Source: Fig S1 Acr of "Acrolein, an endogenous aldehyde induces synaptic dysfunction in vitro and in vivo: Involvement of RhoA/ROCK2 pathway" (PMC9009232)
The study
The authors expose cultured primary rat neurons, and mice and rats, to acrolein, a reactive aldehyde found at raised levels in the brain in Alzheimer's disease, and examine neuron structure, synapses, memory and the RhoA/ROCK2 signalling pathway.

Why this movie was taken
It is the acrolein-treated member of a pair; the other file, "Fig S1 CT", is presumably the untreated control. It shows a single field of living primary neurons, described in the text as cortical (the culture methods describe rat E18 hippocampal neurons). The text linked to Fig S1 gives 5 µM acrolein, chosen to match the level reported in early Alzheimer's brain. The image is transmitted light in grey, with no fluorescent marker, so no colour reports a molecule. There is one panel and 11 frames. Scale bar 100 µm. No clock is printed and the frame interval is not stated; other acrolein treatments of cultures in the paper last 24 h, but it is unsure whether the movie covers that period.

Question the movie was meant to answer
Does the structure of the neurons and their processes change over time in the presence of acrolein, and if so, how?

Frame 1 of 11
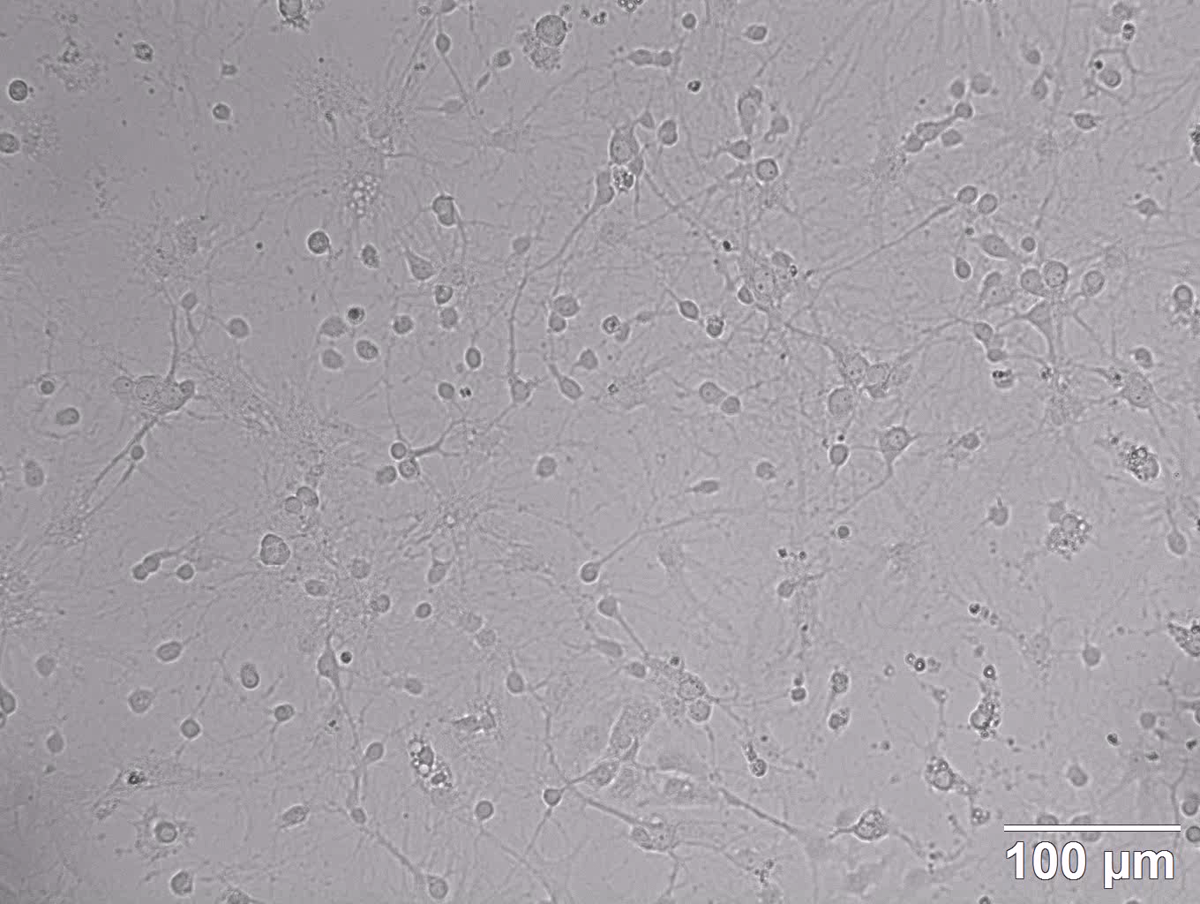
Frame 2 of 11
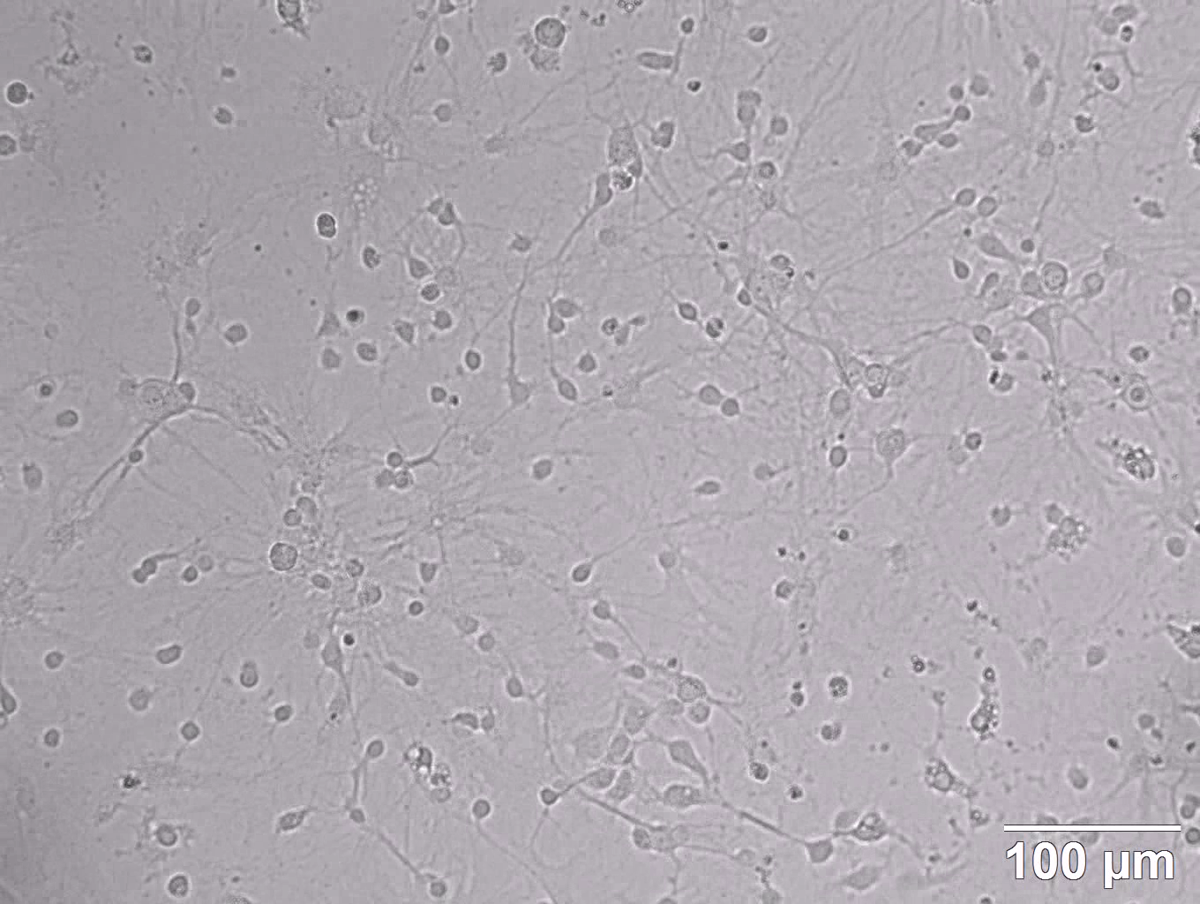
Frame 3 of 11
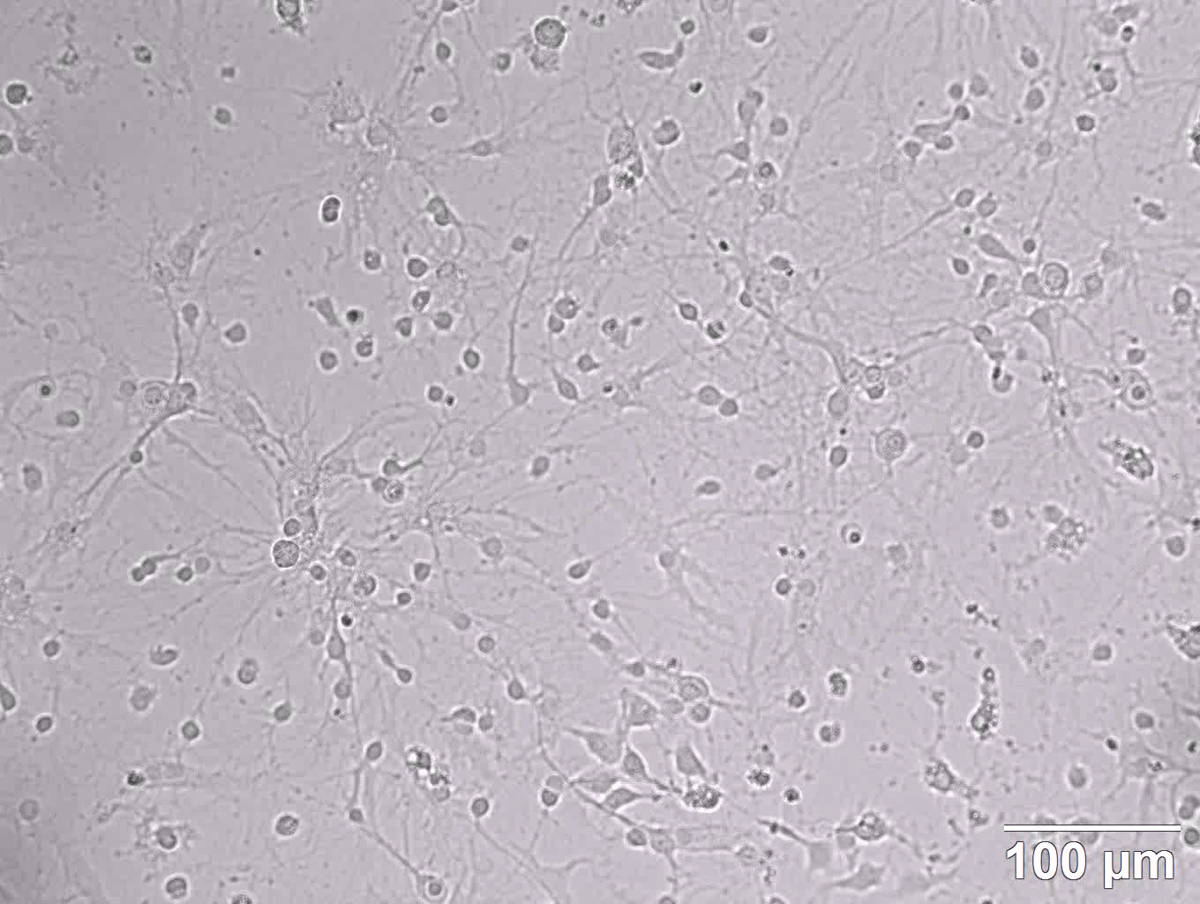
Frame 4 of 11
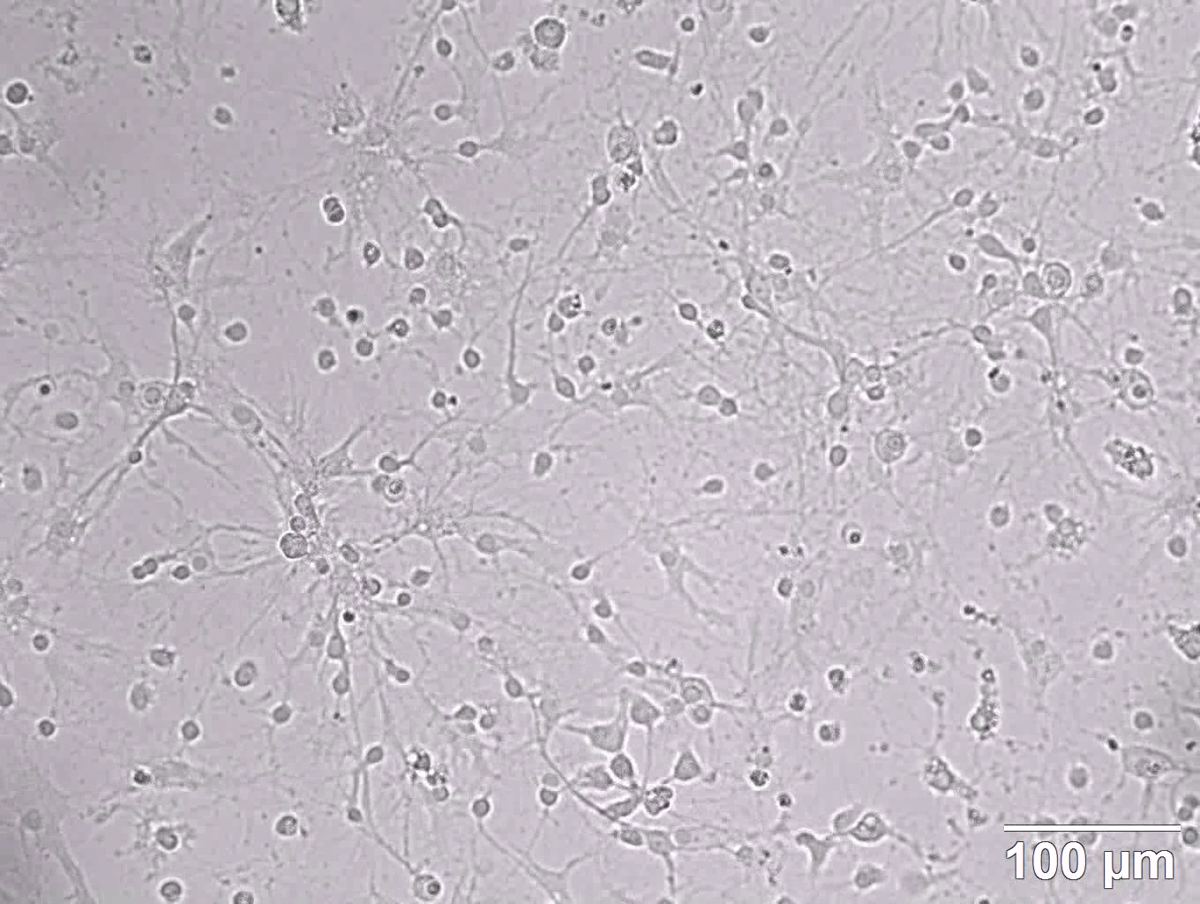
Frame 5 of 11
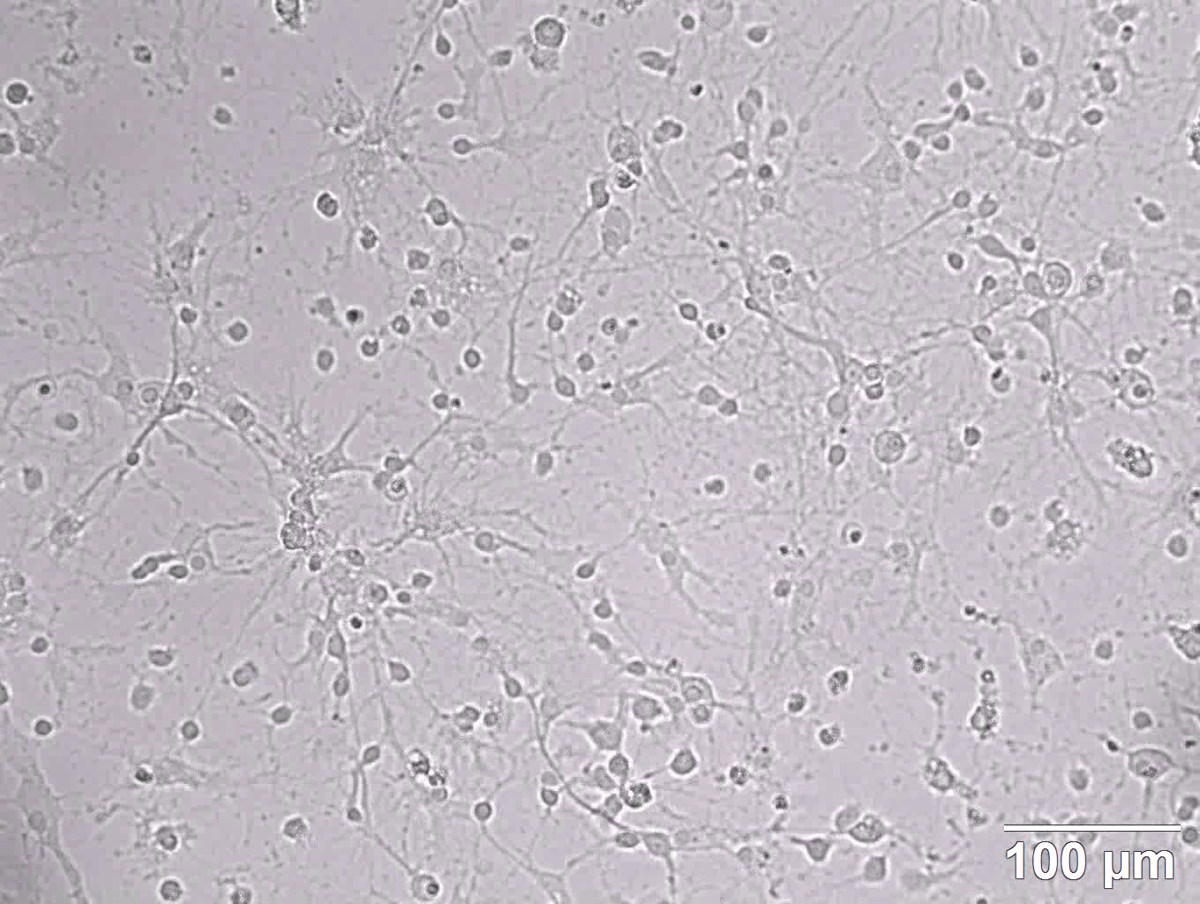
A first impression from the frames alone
The left cluster pulls its surroundings inward early, and the movement later stops or partly reverses. By eye in the close-up, the dense dark body below the cluster moves about 20 µm toward it over frames 1-4, while the vacuole-packed cell further below hardly moves, so this is not stage drift. It then slips back a few µm. The soma group beside the cluster moves about 10 µm toward it by frame 3, then drifts about as far or further the other way by frame 11, toward the neighbouring fibre hub. A dense, probably dead body would act as a passive tracer of tension. The timing suggests an early network contraction that eases as the radial neurites thin, so tension may pass from one anchor to another. The notes record crowding but not the reversal. The link to neurite loss is inference.

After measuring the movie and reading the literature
Neuron cluster pulls in early, then slackens
In one field of cultured brain cells given acrolein, one cluster drew its near neighbours inward by roughly 5–24 µm early in the movie and then let most of them slide partly back; the single untreated field showed no pull of this size.

What cannot be said comes first. No label, inhibitor, vehicle control or repeat field exists here, so neither acrolein nor any cell type can be named as the cause. The one mechanism test I could run, shrinkage of granular texture, gave no support at the main hub.

The movement itself is real. After removing drift, 19 of 19 patches near the left cluster moved inward between frames 1 and 2, and 21 of 23 in the next interval, at about 5 µm per frame. Motion then stopped and was outward on average in all 7 remaining intervals. Of 6 objects followed throughout, all came in and 5 went partly back, ending on average 8 µm inside their start. The dense body went from 56 to 32 and back to 38-41 µm from the hub; two cells of the neighbouring group reversed completely. The effect is local: in the next ring only 2 of 5 objects came in. The right-hand cluster was still, which rules out focus change. A second hub contracted weakly, with a marginal rebound. None of three control clusters moved comparably, although one crept in by about 1.2 µm and the control is a single unmatched field.

The interpretation survives in part. Inward and then outward mean motion in 8 of 8 directions (6 of 8 beyond two standard errors each time) fits contraction and relaxation. The idea that tension passes to the fibre hub does not hold: that hub was itself pulled 18 µm toward the cluster, and none of the three group cells came measurably nearer to it after frame 3. The group's drift is simply recoil.

What pulls is uncertain. By eye, a granular mat condenses at the hub, flat cells shrink in the top hub, and the fibre hub ends as a granular ball. That slightly favours flat supporting cells dragging neurons, but texture at the left hub did not shrink, and 3D cultures contract mainly through their neurons. Shortening neurites remain nearly as likely. The pull also falls in the opening frames while the image is settling, so handling could be the trigger. Whether neurite loss causes release was not measurable.

The paper uses this movie only for axon rupture and neurite loss; none of the text passages, the legends, Figures 1, 4 and 5, or Figs S2 and S3 reports moving cell bodies. Contracting cell masses that stretch axons are known, as is reversible ROCK-driven neuronal contraction. This is a new case of a known kind, seen strongly at one hub in one field.

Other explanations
Mechanism rivals (these compete with flat supporting cells, about 45%):
1. Neurites shorten and pull the cluster together, then break or let go: about 35%. For: fibres look straighter by frame 4; the paper shows RhoA/ROCK2 and p-cofilin up at 24 h and ROCK inhibitors sparing neurites; left-hub texture did not shrink. Against: flat cells visibly shrink in the top hub. Neurite loss was not measurable: the fibre index failed even on a radial hub visible by eye.
2. Ordinary clustering of neurons in culture: about 10%. For: one control cluster creeps in by about 1.2 µm. Against: far smaller, and it does not predict the rebound.
3. Other or mixed: about 10%.

Trigger rival (compatible with any mechanism):
4. Handling, warming or medium change at the start of filming rather than acrolein: about 40%. For: inward motion occurs in frames 1-4 while brightness (165 to 191) and sharpness change. Against: the control's own brightness settling (146 to 136.5) came without such motion, though it is one unmatched field.

Other readings:
5. Drift, focus breathing or tracking error: about 2%. Against: right cluster still, far neighbours still, match score 0.95-0.98 on the dense body.
6. Tension handed to the fibre hub: about 5%. Against: that hub was itself pulled from 69.6 to 51.2 µm from the left hub by frame 6, returning to 56.5; patches on both its sides moved away from it in frames 4-8 (-0.78 and -0.28 µm per frame); 0 of 3 group cells came measurably nearer to it after frame 3. A process does visibly join the top cell to it late, so a local link is not excluded.

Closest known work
Nearest: PMC5478281 (opened, passages): contracting olfactory explants pull on their axon network and stretch axons by about 15 µm within 20 min of serum; networks later collapse. Same: a cell mass pulling attached processes by a similar distance. Differs: explants, no toxin, and no rebound of surrounding cell bodies in what I read.

PMC4179426 (opened, passages): cannabinoids cause rapid, reversible Rho/ROCK/myosin II contraction in cultured neurons. Same: reversible contraction, a pathway the source paper implicates. Differs: minutes, growth cones and dendrites, not a group moving neighbours; reversal followed washout or continued exposure.

PMC8129100 (opened, passages): 3D neuron-astrocyte cultures contract and cluster, mainly driven by neurons; astrocytes reduce contraction. Same: collective contraction. Differs: 3D, days, no toxin. It counts against a glial motor.

PMC9009232 (source, opened): neurite loss and ROCK2 activation only. PMC5641356: abstract only, S1P-induced neurite retraction. Fukutsu 2021 (acrolein, ROCK1, glial migration): known only as cited in the source.

Left as new: pull-in and partial rebound of cell bodies around one hub in an acrolein-treated field (6 of 6 in, 5 of 6 back).

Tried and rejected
Granular-texture spread as a test of shrinking flat cells: fell at the top hub, did not fall at the left hub, and drifted in reference regions too. Radial-fibre index: failed to single out the visible hub, so says nothing about neurite loss. First tracks of the two lower soma-group cells jumped to the top cell; redone with a smaller search. Two tracks with poor match scores dropped. Pull-in against rebound per object: correlation -0.18 with six objects, so no sign that those pulled most rebounded most. Ten searches found no paper on acrolein and collective contraction; they cover open titles and abstracts only.

